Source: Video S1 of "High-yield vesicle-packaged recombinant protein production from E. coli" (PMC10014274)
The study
The authors fuse VNp, a short peptide made from the amino-terminal 38 residues of human alpha-synuclein, to recombinant proteins in E. coli, and test what this does to the cells, their membranes and the protein made.

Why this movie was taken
It belongs to the part asking whether making VNp a dimer changes its effect. A leucine zipper (LZ) was added to VNp so that it pairs. Live E. coli BL21 DE3 carry an induced plasmid (pRSFDuet-1) expressing both VNp-LZ and CydAB-mNeongreen. CydAB-mNeongreen labels the inner membrane and is the only signal described; VNp-LZ carries no fluorescent tag here. Single greyscale panel, structured illumination microscopy (SIM), with cells under a thin LB-agarose pad. The legend gives 100 ms per frame; it is not fully clear whether this is acquisition or playback timing. 20 frames; no clock or scale bar is visible.

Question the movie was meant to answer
How is the labelled inner membrane arranged in cells expressing dimeric VNp, and does anything about it change over time?

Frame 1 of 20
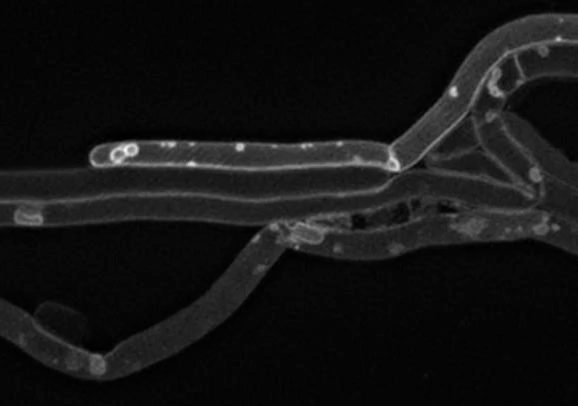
CydAB is cytochrome bd oxidase, a respiratory complex that spans the inner membrane, so its mNeongreen tag traces that membrane. In a normal E. coli rod, the inner membrane is a nearly continuous sheet beneath the wall, with almost no internal compartments, and it folds inward mainly at division. The VNp sequence comes from the part of alpha-synuclein that folds into an amphipathic helix on lipid and can bend membranes. Pairing it through the zipper could let one dimer engage two membrane patches, or hold curved membrane together. The movie asks where that leaves the inner membrane, and whether the arrangement is stable.

These cells are already remodelled. Many are long filaments with few obvious cross-walls, so growth has probably outrun division, a common response to expression or membrane stress. CydAB still outlines the cell edges, but it also marks closed rings with dim centres near one pole, a ring at a sharp cell junction, elongated loops and many peripheral spots. The rings suggest membrane-bound vesicles inside the cell, although an invagination still joined to the envelope could look the same in one optical section. Spots may be smaller vesicles or CydAB clusters. Labelling varies between cells, probably reflecting uneven expression. VNp-LZ is untagged, so its presence on these membranes is inferred.

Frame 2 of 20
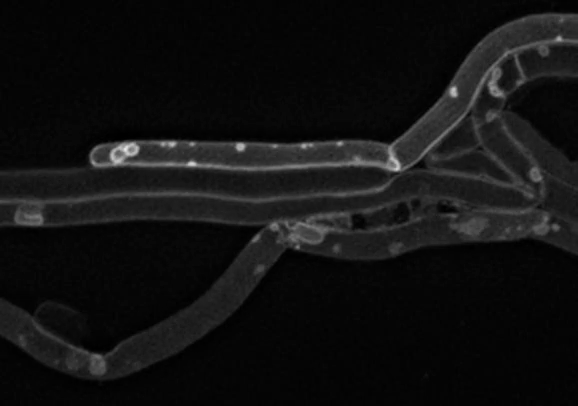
The inner-membrane layout holds over this interval: the CydAB-labelled envelope, the ring at the sharp junction and the small peripheral spots all keep their places. The spots are therefore not roaming freely at this timescale. They may be attached to the envelope or held by crowded cytoplasm, but with uncertain frame timing one step cannot tell these apart.

The larger internal bodies hold too. The two rings near the pole of the brightest cell keep the same spacing, and the elongated loop and the hook-shaped body in the curved cell keep their outlines. The only hint of movement is a small faint body in the filament beyond the elongated loop, whose centre shifts by less than a tenth of a cell width away from the narrow junction as it becomes rounder. A small membrane body free in the cytoplasm would jostle like this, and a change of shape or tilt could contribute. No ring visibly buds, fuses or splits, so the paired rings are best read as neighbours in contact, not yet as a fusion event.

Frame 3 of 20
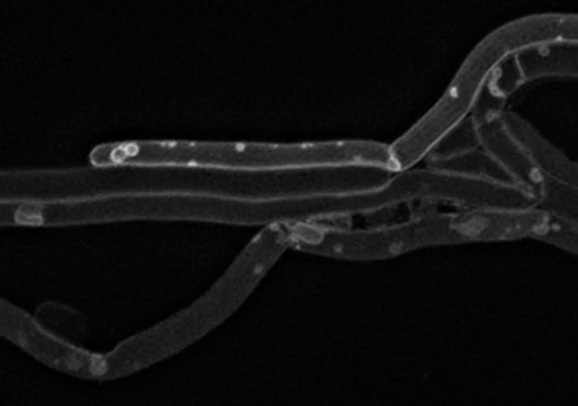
The envelope and the large internal membranes stay fixed, while the smallest internal bodies shift slightly. The inner membrane at the cell edge is pressed against a stiff wall by turgor, so its outline is expected to barely move. The elongated loop, the boxy compartment in the neighbouring filament and the hook in the curved cell also keep position and outline, so they may be held by contacts with the envelope or simply be too large to move far in one step. In contrast, the faint bodies in the two filaments that meet at the narrow junction each shift slightly away from it, by less than a tenth of a cell width. Such small steps fit thermal motion in crowded cytoplasm, though a change in outline could account for part of them.

At the sharp junction, the CydAB line crosses the full cell width and meets the ring, so the ring sits against a cell boundary, possibly a division site where surplus inner membrane has folded. The paired polar rings remain separate.

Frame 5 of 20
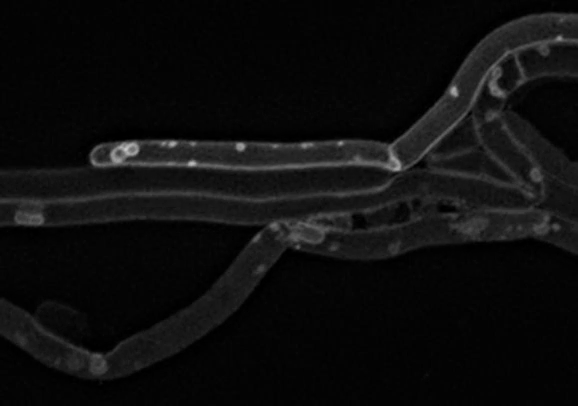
The membranes now show two kinds of behaviour. The small CydAB spots along the edge of the brightest cell keep their places, while faint bodies in the dimmer filaments move. The clearest is the body in the filament that holds the elongated loop: after small back-and-forth steps it moves almost a fifth of a cell width toward the loop. The body in the filament across the narrow junction shifts away a little more, then returns and ends closer to the junction. Crowded cytoplasm alone would not obviously hold one set and let the other move, so the edge spots are probably attached to, or part of, the inner membrane, although crowding may differ between cells.

The boxy compartment in the long filament keeps its outline and position, and its dim interior is only a little less distinct. A body this large, lying along the cell edge, may be attached there. The ring at the sharp junction still shows a dim centre where it meets the cross-line, so a fold joined to that boundary and a vesicle lying against it both remain possible. The paired polar rings still touch, with both outlines intact, so fusion remains unsupported.

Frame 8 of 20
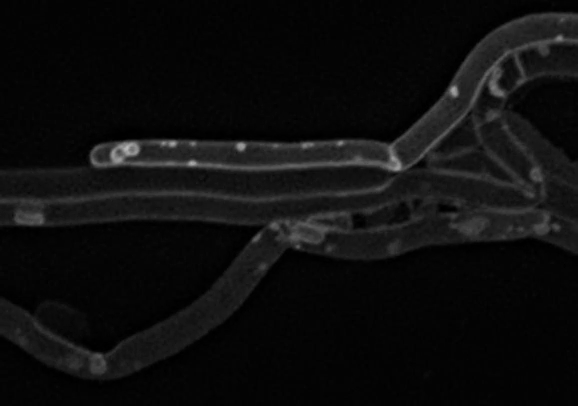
Two small membrane bodies now move while the larger internal membranes stay put. The faint body in the filament with the elongated loop continues toward the loop by about another sixth of a cell width. The body in the filament across the narrow junction also moves toward that junction, by a smaller amount. They travel in opposite directions while the envelopes around them stay still, so drift of the sample cannot explain them. Each could still be a random walk: two bodies converging over a few steps is not enough to show directed transport, and E. coli has no known motor that carries vesicles.

The paired polar rings stay in contact with separate outlines, where two fully merged vesicles would be expected to round up into one. Their persistence suggests a stable contact. VNp-LZ could be bridging them, but simple crowding at the pole would also hold them together, and the untagged peptide cannot be placed there.

The hook in the curved cell keeps its overall form. Dim centres are fading together in the boxy compartment, the hook and the ring at the sharp junction, which points to weakening image contrast, not to membranes filling in.

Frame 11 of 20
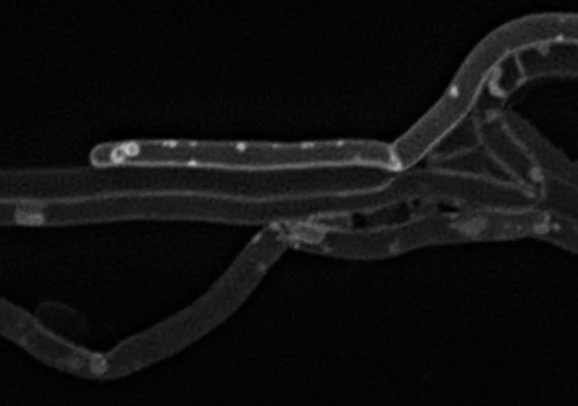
The small body in the filament with the elongated loop now reaches the loop, while the inner-membrane system around it keeps its organisation. It covers about another tenth of a cell width, more slowly than before, and ends just beside the loop's rounded end. Since frame 3 it has crossed about two fifths of a cell width, mostly in one direction. A random walk can give one such run, so directed movement is not shown. Its slowing could mean contact with the loop, a crowded patch there, or chance. The body across the narrow junction hardly moves over the same steps, so the two are not being carried by a common flow.

The boxy compartment keeps its outline, and the hook keeps its form. The polar rings still touch as two outlines, so contact without merging continues to fit best. CydAB spots along the brightest cell's edge again hold position, supporting attachment to the envelope.

Dim centres in the boxy compartment, the smaller polar ring and the ring at the sharp junction have all become fainter since the start. Unrelated bodies in different cells would not be expected to fill together, so this is probably loss of image contrast.

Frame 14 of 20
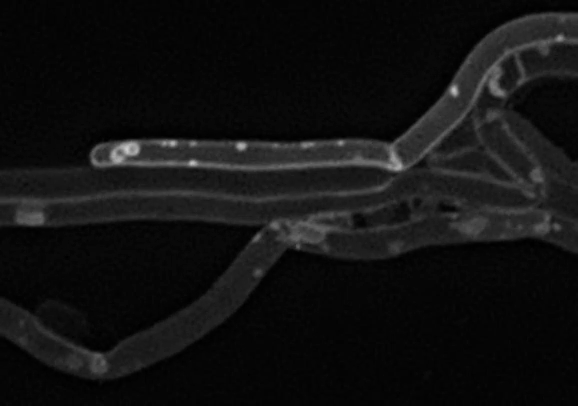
The inner membrane and its larger internal bodies keep their arrangement, while one small CydAB-labelled body drifts. It is the faint spot in the filament across the narrow junction from the elongated loop, which hardly moves at first, then shifts over the next two steps, along the filament and away from the junction. The net distance is about a fifth of a cell width. It had moved toward the junction earlier, so this is a change of direction, as expected of a random walk in crowded cytoplasm. It is probably passive motion of a small vesicle or membrane fragment, not transport.

The body that approached the elongated loop has almost stopped beside it, and its signal now blurs into the loop's edge. It could be touching the loop, but two close membranes merge optically at this resolution, so attachment or fusion cannot be claimed.

The edge spots in the brightest cell again stay put over the same period, which strengthens the case that they are anchored to the envelope, though the two cells may differ in crowding. The boxy compartment keeps its outline while its dim interior stays indistinct. The hook persists, and the polar rings remain in contact without rounding up into one. No budding, fusion or new division wall is visible.

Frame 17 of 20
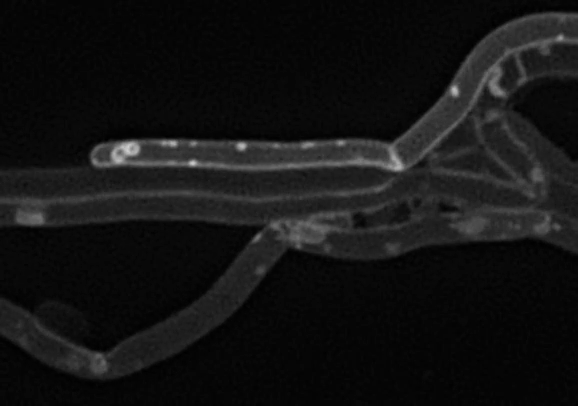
The internal membranes keep jostling within a fixed envelope, and the drifting CydAB body now reverses. The faint spot in the filament across the narrow junction barely moves for two steps, then shifts slightly back toward the junction, undoing part of its earlier displacement. A reversal is what passive, confined motion predicts, so it weakens the case for directed transport. The body beside the elongated loop stays where it came to rest and does not approach further. Two bodies of similar brightness therefore differ, one still wandering and one nearly still, which is compatible with the second being held against the loop or its surroundings, but a few steps cannot show that.

CydAB spots along the brightest cell's edge remain fixed, as expected if they are attached to the envelope. The polar rings stay paired and separate, and the hook persists. The boxy compartment no longer shows a distinct lumen, but its outline has not changed, so fading contrast explains this better than a change of shape. No lasting reorganisation is visible.

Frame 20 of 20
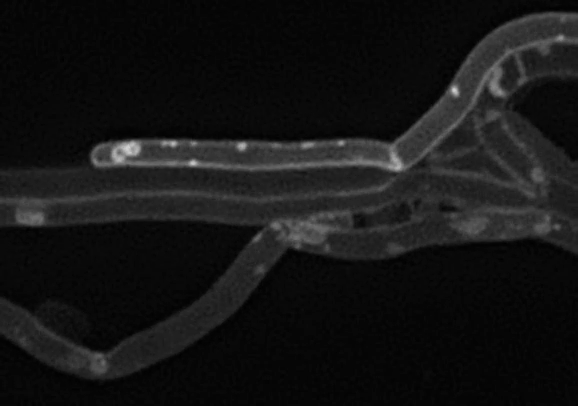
The internal membranes end the movie with the layout they had at the start, stable in place inside a fixed envelope. The small body in the filament across the narrow junction hardly moves over these last steps, and the body beside the elongated loop only changes outline, so neither shows sustained transport. CydAB spots along the brightest cell's edge, the cross-line at the sharp junction and the hook all hold position.

The polar rings show less distinct lumens, yet they remain a two-lobed pair with the same spacing as in frame 1. Merged vesicles would be expected to round up and draw together, so loss of image contrast explains this better than fusion. The boxy compartment likewise keeps its outline but shows no clear lumen.

Inner membrane has therefore probably been built into internal bodies before filming, with no visible budding or fusion afterwards. VNp-LZ could stabilise them by bridging membranes, but the peptide is untagged and there are no comparison cells here. Overexpressed membrane proteins can by themselves make E. coli build internal membranes (PMC6163855), and CydAB-mNeongreen is also plasmid-expressed, so its own production is an alternative cause. Slower remodelling could also escape such a short recording.

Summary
CydAB-mNeongreen traces the inner membrane, normally a nearly continuous sheet beneath the wall. In these VNp-LZ-expressing filaments it also marks rings, loops and peripheral spots, already present in frame 1. Sparse cross-walls suggest that growth outran division.

If 100 ms is the acquisition interval, the movie spans about 2 s. The envelope, edge spots and large internal bodies hold position throughout, consistent with turgor pressing the membrane to the wall and with spots being attached. The polar rings touch, keep the same spacing and never visibly merge. Two small bodies move. In the filament across the narrow junction from the elongated loop, one wanders back and forth along the cell: toward the junction between frames 4 and 8, away by about a fifth of a cell width between frames 11 and 14, and partly back by frame 20, as confined passive motion would predict. In the loop's own filament, the other moves about two fifths of a cell width toward the loop, nearly all of it between frames 3 and 11 (0.2–1.0 s), then stays beside it. Lumens fade in several separate bodies while their outlines stay the same, so weakening SIM contrast, perhaps from bleaching, is a better explanation than membranes changing shape.

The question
The movie answers it partly. Frame 1 shows the arrangement best: the labelled membrane lines the cell edges and occasional cross-walls, and also forms internal rings, loops and spots. Single optical sections cannot prove that the rings are sealed vesicles. Comparing frames 1, 8, 14 and 20 shows that this organisation persists, with two small bodies displaced but no clear budding, fusion or division. Stability is therefore supported only for a recording of roughly 2 s, if the timing is as stated. The movie does not show how the bodies formed or that dimeric VNp caused them, because VNp-LZ is untagged and there are no monomer or VNp-free cells. Overexpressed membrane proteins can alone induce internal membranes in E. coli (PMC6163855), so plasmid-made CydAB could contribute.

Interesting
1. A small body moves toward the elongated loop and settles beside it (frames 3, 5, 8, 11, 20). It could have been captured by membrane bridging, perhaps through VNp-LZ, have met a crowded region, or have stopped there by chance. Confidence is high in the shift, low in capture. Test: track many bodies in 3D with VNp-LZ, monomeric VNp and a zipper mutant.

2. The edge spots in the brightest cell do not move relative to the envelope. In cells with a chromosomal tag, cytochrome bd and other respiratory complexes form patches that diffuse in the membrane, with bleached areas refilling in about 10 s (PMC4082705). Spots this still may be folds or tethered vesicles, not ordinary patches, but about 2 s is short. Confidence is high in the stillness, low in its cause. Test: film longer, bleach single spots, and compare with CydAB alone. The polar rings need the same bleaching test, plus cryo-electron tomography, to tell tethered vesicles from lobes of one membrane.

3. A faint rounded outline lies against the outside of the lower bent filament and persists throughout. It could be a shed vesicle, a bleb or the remains of a lysed cell; since it carries some signal, it may contain inner membrane. Confidence is low. Test: co-label outer membrane and DNA, add a dye for leaky cells, and film for hours.

